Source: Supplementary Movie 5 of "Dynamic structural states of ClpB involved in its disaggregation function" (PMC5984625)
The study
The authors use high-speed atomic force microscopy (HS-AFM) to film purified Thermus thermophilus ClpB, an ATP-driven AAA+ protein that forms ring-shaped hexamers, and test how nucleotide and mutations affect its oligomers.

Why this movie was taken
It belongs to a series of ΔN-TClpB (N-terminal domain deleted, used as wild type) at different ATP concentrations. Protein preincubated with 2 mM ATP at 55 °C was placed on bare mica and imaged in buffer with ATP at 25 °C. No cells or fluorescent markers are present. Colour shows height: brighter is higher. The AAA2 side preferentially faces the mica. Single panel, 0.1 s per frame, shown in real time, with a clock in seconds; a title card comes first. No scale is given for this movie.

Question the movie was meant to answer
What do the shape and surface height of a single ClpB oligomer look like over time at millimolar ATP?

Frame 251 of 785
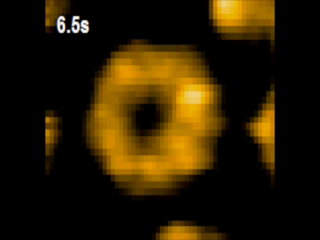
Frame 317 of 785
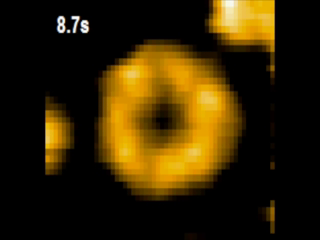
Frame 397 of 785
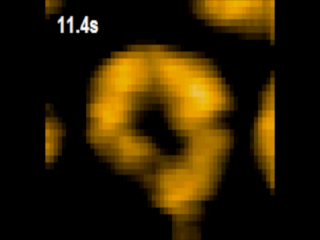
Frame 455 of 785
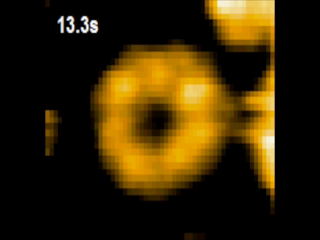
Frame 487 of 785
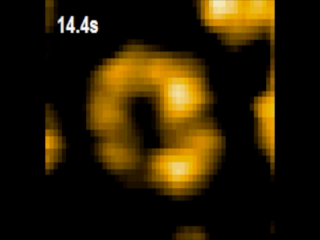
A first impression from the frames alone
When the ring splits, both arcs seem to rise in the same rotational direction, as two same-handed half-spirals would. Seen in frames: at 12.3, 14.4, 14.6 and 15.4 s the upper arc is highest at the shoulder subunit and the two-subunit lower arc is highest at the bottom subunit. Going clockwise in the image, each is the last subunit before a gap. At 4.2 and 22.4 s, when the break is at the left joint instead, the high point of the lower arc is the lower-left subunit, again the last one clockwise before the gap. The high end thus appears to move with the break. At 5.6 s, just after the top joint had parted, the upper-left subunit beside it is very high, which also fits, although the shoulder is high too. Established knowledge: stacked identical AAA+ subunits form ramps of one handedness. Inference: the open forms are two ramps of the same hand with a height step at each joint. The earlier notes mention half-spirals but not this handedness test. Trailing-edge probe error in one scan direction would not easily raise the right side of the upper arc and the left side of the lower arc together. The shoulder is usually high in closed rings too, so the lower arc carries most of the evidence.

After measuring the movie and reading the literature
Split ClpB rings form two same-handed ramps
In this ring-shaped protein motor, 55 of 64 lasting tall spots in five wild-type films have the deeper dip on their clockwise side, which fits the same-handed "twisted half-spirals" that the source paper already named, plotted and modelled.

ClpB is a ring of six motor subunits. In this film one ring on mica repeatedly splits. The first reader saw that each arc seemed tallest at its last subunit before a gap, going clockwise, as if both arcs were ramps of one hand.

The strict version does not hold at every gap. Counting each opening once and correcting for the closed ring, 23 of 38 gap events fit, which chance could give (p=0.13). The first reader's worry was right: the shoulder is tall in closed rings, and it explains much of the right-hand gap and the reversal when the top joint opens.

The narrower version holds. At the lower-left gap 5 of 5 events (35 of 35 scans) fit, and when the break moved from about 196° to about 250° the high point of the lower arc moved with it, from about 160° to about 205°. After subtracting the closed-ring profile, both arcs still climb clockwise at 14.1-15.6 and 19.8-20.8 s. A measure that ignores gap position finds a slow clockwise rise and sharp drop in 95% of 73 open scans and 47% of 83 closed ones, and shifting the centre does not change this.

The hand repeats in the four other wild-type movies. Of tall spots lasting three scans or more, 55 of 64 over five movies have the deeper dip on the clockwise side. The bias is strong in six of eight azimuth bins, including opposite sides of the ring, but weaker at 45° and 225°; a simple lag simulation gave none. Trace/retrace and tip shape are untested. The hyperactive mutant in Movie 9 scored the other way, without a usable ring centre, so the claim stops at wild type. Colour bars in the paper are black below about 5 nm, so some gaps may be low subunits.

This is already the paper's result. The authors describe half-spirals joined head-to-tail with descending heights, and call the spiral left-handed. Supplementary Fig. 3c plots the same hand and 3e models it. Supplementary Fig. 6 shows it in open oligomers: in 6 of 6 the clockwise end is higher than the other. Supplementary Fig. 11d is an exception. A reviewer called the forms over-interpreted.

What is seen is a consistent brightness ramp; that it is a left-handed protein stack is inferred, and its cause is untested. The hand is opposite to the right-handed substrate-bound cryo-EM spiral, but that contrast also follows from the authors' assignment. Only the tally is new.

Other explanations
1. Static tall shoulder plus random gaps. For: right gaps fall from 24/29 to 18/29 scans when corrected; top gaps 0/6 raw. Against: non-shoulder events 23/27, moving lower high point, Movies 1-4. As the whole explanation about 5%; as a contributor to Movie 5, likely.

2. Probe or feedback lag. It should change sign with azimuth. Seen: 85-97% clockwise in six of eight 45° bins (0, 90, 135, 180, 270, 315°), but 74% at 45° and 60% at 225° (n=20), and a few small movie-bins reversed (Movie 2 at 45°, n=6, 17%; Movie 5 at 270°, n=6, 17%; Movie 4 at 135°, n=9, 44%). A simple one-direction lag simulation gave skew within 0.02 and a step within 7 units. Retrace and tip shape untested. About 4%.

3. Any loose end subunit tips up at a break, either side. Fits the exceptions and the weak 23/38; does not predict 55/64. About 5%.

4. Filtering, rendering or centring error. Centre shifts do not change the result; display mirroring would flip the absolute hand but not its sameness. About 1%.

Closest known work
PMC5984625 (source; opened): same form, height order and hand in single examples (S3, S6). Left over: only a count over scans and movies.

PMC8376356 (keyword passages opened): 3D models from the same data; half-spiral as a dimer of trimers with two opposite seams. Hand not tested in the passages read.

PMC6546751 (keyword passages opened): substrate-bound hyperactive ClpB with ATPgammaS is a right-handed spiral by cryo-EM; opposite hand, different conditions.

PMC6987120 (abstract only): RavA, spiral and C2 ring with two nucleotide-free seams; different protein.

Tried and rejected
- All deep gaps as equal evidence: 23/38 corrected events, not significant.
- Shallow minima (<300) as gaps: 64% raw, 55% corrected.
- Right-hand gap as evidence: mostly the standing shoulder.
- Second-deepest dip in Movie 5's most corrugated third: 50%, no bias; both dips agreeing 42% against 7% both opposite. Movie 4 second dip 43%.
- Treating scans as independent: replaced by events and tracks. The lasting-track exceptions are 9 of 64, including Movie 1 scans 329-346 (16 scan-peaks) and Movie 5 shoulder scans 37-59 (15).
- Movie 9: opposite sign, no usable centre.
- nm conversion: not done, no height scale for Movie 5.
- Movie 4's file carries a 1 mM ATP card though listed as 2 mM.

